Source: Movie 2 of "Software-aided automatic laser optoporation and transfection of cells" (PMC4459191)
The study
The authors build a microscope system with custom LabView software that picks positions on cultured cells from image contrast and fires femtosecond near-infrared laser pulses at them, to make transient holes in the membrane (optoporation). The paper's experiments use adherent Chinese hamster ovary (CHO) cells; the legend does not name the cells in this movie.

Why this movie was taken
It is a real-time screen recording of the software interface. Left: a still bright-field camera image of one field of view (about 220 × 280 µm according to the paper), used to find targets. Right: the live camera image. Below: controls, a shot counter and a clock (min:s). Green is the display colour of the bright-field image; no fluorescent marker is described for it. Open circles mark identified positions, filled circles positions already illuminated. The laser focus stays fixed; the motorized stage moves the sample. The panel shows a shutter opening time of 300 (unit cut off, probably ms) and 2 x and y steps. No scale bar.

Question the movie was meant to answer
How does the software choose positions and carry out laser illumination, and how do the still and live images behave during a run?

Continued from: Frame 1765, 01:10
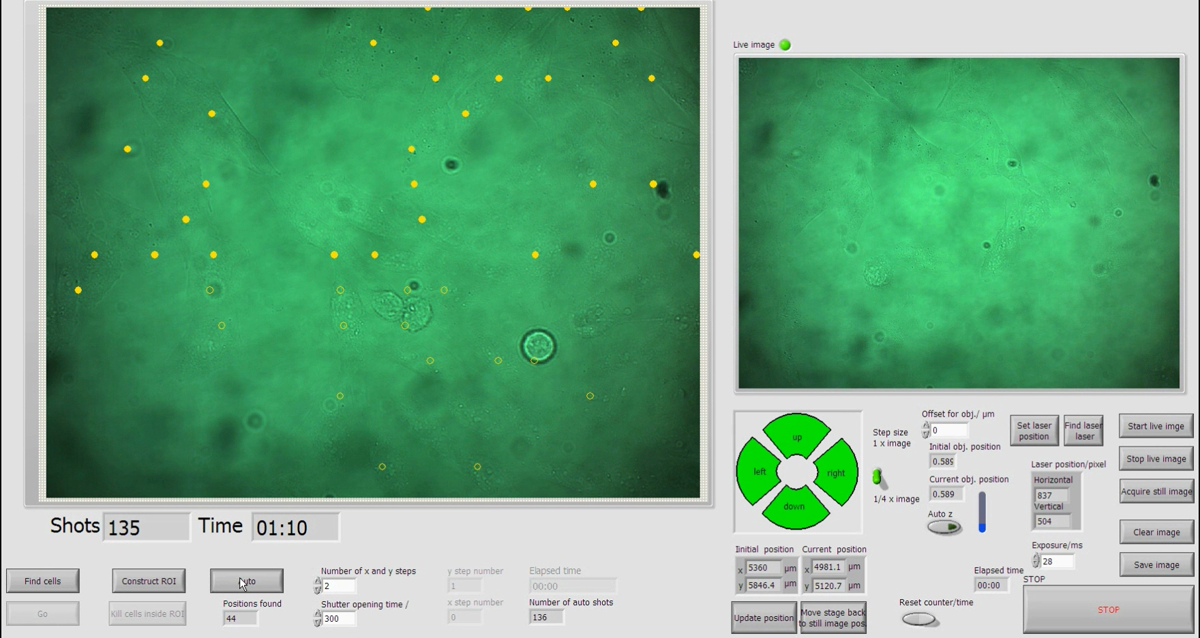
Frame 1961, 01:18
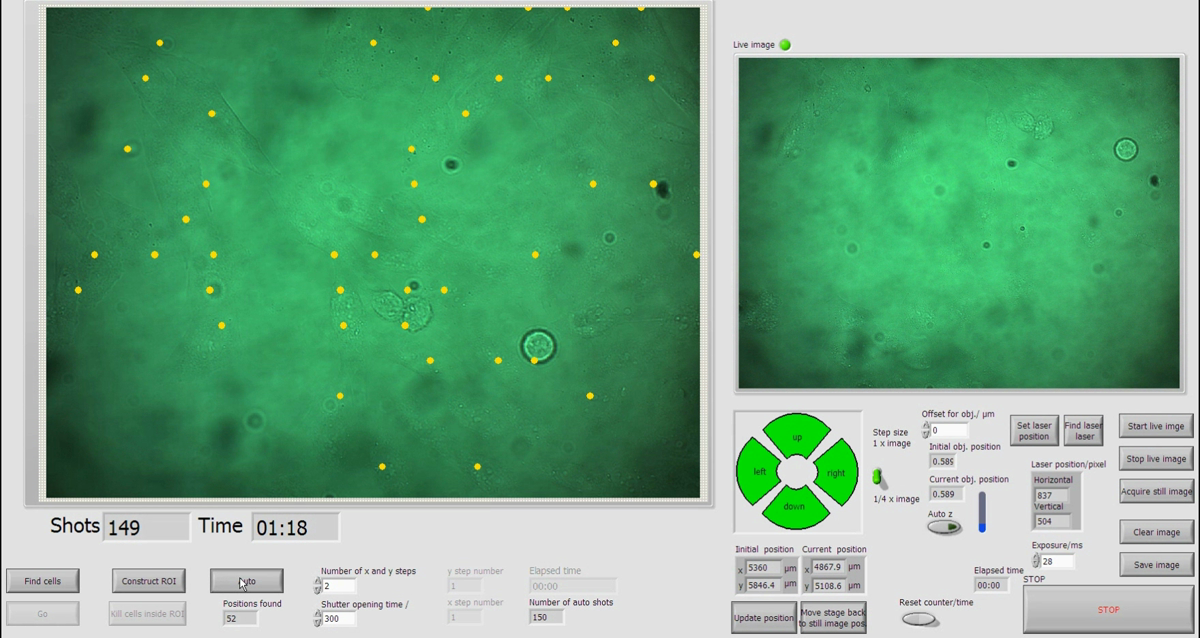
The software has finished the third field: its last 14 targets were fired in about 7 s. The granular touching pair and the smooth sphere now have the before-and-after view they lacked. The pair was targeted at about 01:11, near its upper margin, and at 01:13, and the flatter granular cell beside it also took two hits, the first with a bubble of about 5 µm at its edge that shrank to a dot within 0.2 s. By about 01:17 the pair is still joined and granular. The sphere was fired at its edge at about 01:15 without a bubble. Nearly 2 s later it keeps its sharp rim and its diameter of about 14 µm. Any breach has therefore not yet caused visible swelling, blebbing or lysis, although grazing shots remain possible.

Two more bubbles, each over 5 µm at first, formed near the end on thin areas. The last, at the second-to-last target, had shrunk to about 3 µm when the live view stopped updating, so its final collapse is not seen. Three of these 14 stops show clear bubbles, so the same shutter setting frees visible gas only at some spots.

The stage readout has jumped about 280 µm, one field width, to a fourth field, and 52 positions are listed. Uptake is unmeasured.

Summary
Adherent cells, probably CHO, are carried one target at a time to a fixed femtosecond focus, where the pulses should breach the membrane locally so that molecules can enter before repair. The run delivers 149 counted shots in 78 s, about two per second, including stage travel. The first field (50 positions) is finished by about 00:25, the second (55) by 00:54 and the third (44) by 01:18, when 52 more positions are listed.

Thin, spread cells often take several shots, while rounded and paired cells take a few at their margins. The bright pair is fired on at about 00:31, the granular pair at 00:44, the lower rounded cell at 00:48 and the smooth sphere at about 01:15. None visibly bursts, blebs or swells while it can be followed, from about 2 s for the sphere to 35 s for the first field's rounded cell, which stays about 12 µm across (00:22, 00:41, 00:57). Rapid membrane patching would explain this, but so would missed or grazing shots. Round bodies, about 3 to 8 µm wide and probably gas bubbles, appear at the focus on roughly 30 shots, all in the second and third fields. No signal reports pores or uptake.

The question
The movie answers the operation clearly and target selection only partly. Targets lie on evenly spaced rows (00:32, 00:57), about 15 µm apart by the stage readout, at cell margins, granular regions and fixed optical specks. This fits line-by-line contrast detection, although the exact rule is not shown. The single round cell at 00:32 has no target although a row crosses it.

Circles fill row by row as the stage brings each target to the focus (00:32 to 00:48). The still image stays frozen until a new field is loaded (00:57), while live cells shift and blur during travel. The stage steps about 281 by 211 µm between adjoining fields, which fits a 2 × 2 tiling. Successful poration is not tested.

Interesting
1. Laser-made bubbles differ sharply between fields: none was found at 50 stops in the first, but about 15 of 55 in the second and 14 of 44 in the third. They appear exactly at the focus during a shot, shrink within tenths of a second, and one large one travelled with the cells for nearly 2 s (01:07 to 01:09). I am fairly confident that they are gas. Why the first field lacks them is a guess; the focus may have sat differently relative to the cell layer. In other work contact with such bubbles did not itself kill cells (PMC9643501). Varying power and focus height with a membrane-impermeant dye would show whether bubbles predict poration.

2. Dose per cell is uneven: spread cells take repeated hits, some rounded cells none, and specks attract shots. I am fairly sure of the targeting, but not of each membrane hit. Uptake and survival could therefore vary with cell shape. Cell segmentation, propidium iodide entry and later viability, plotted against hits per cell, would test this.

3. Rounded cells and presumed daughter pairs keep their outlines after firing. This could mean small, resealed breaches, or misses; confidence in either is low. Reported resealing of CHO membranes takes 10 to 100 s (PMC10308995), so most follow-ups here are too short to judge. If they are dividing, nuclear envelope breakdown or reassembly might also affect plasmid entry. Calcium and membrane-dye imaging, with and without external calcium, would test repair; a cell-cycle reporter with GFP plasmid would test transfection by stage.

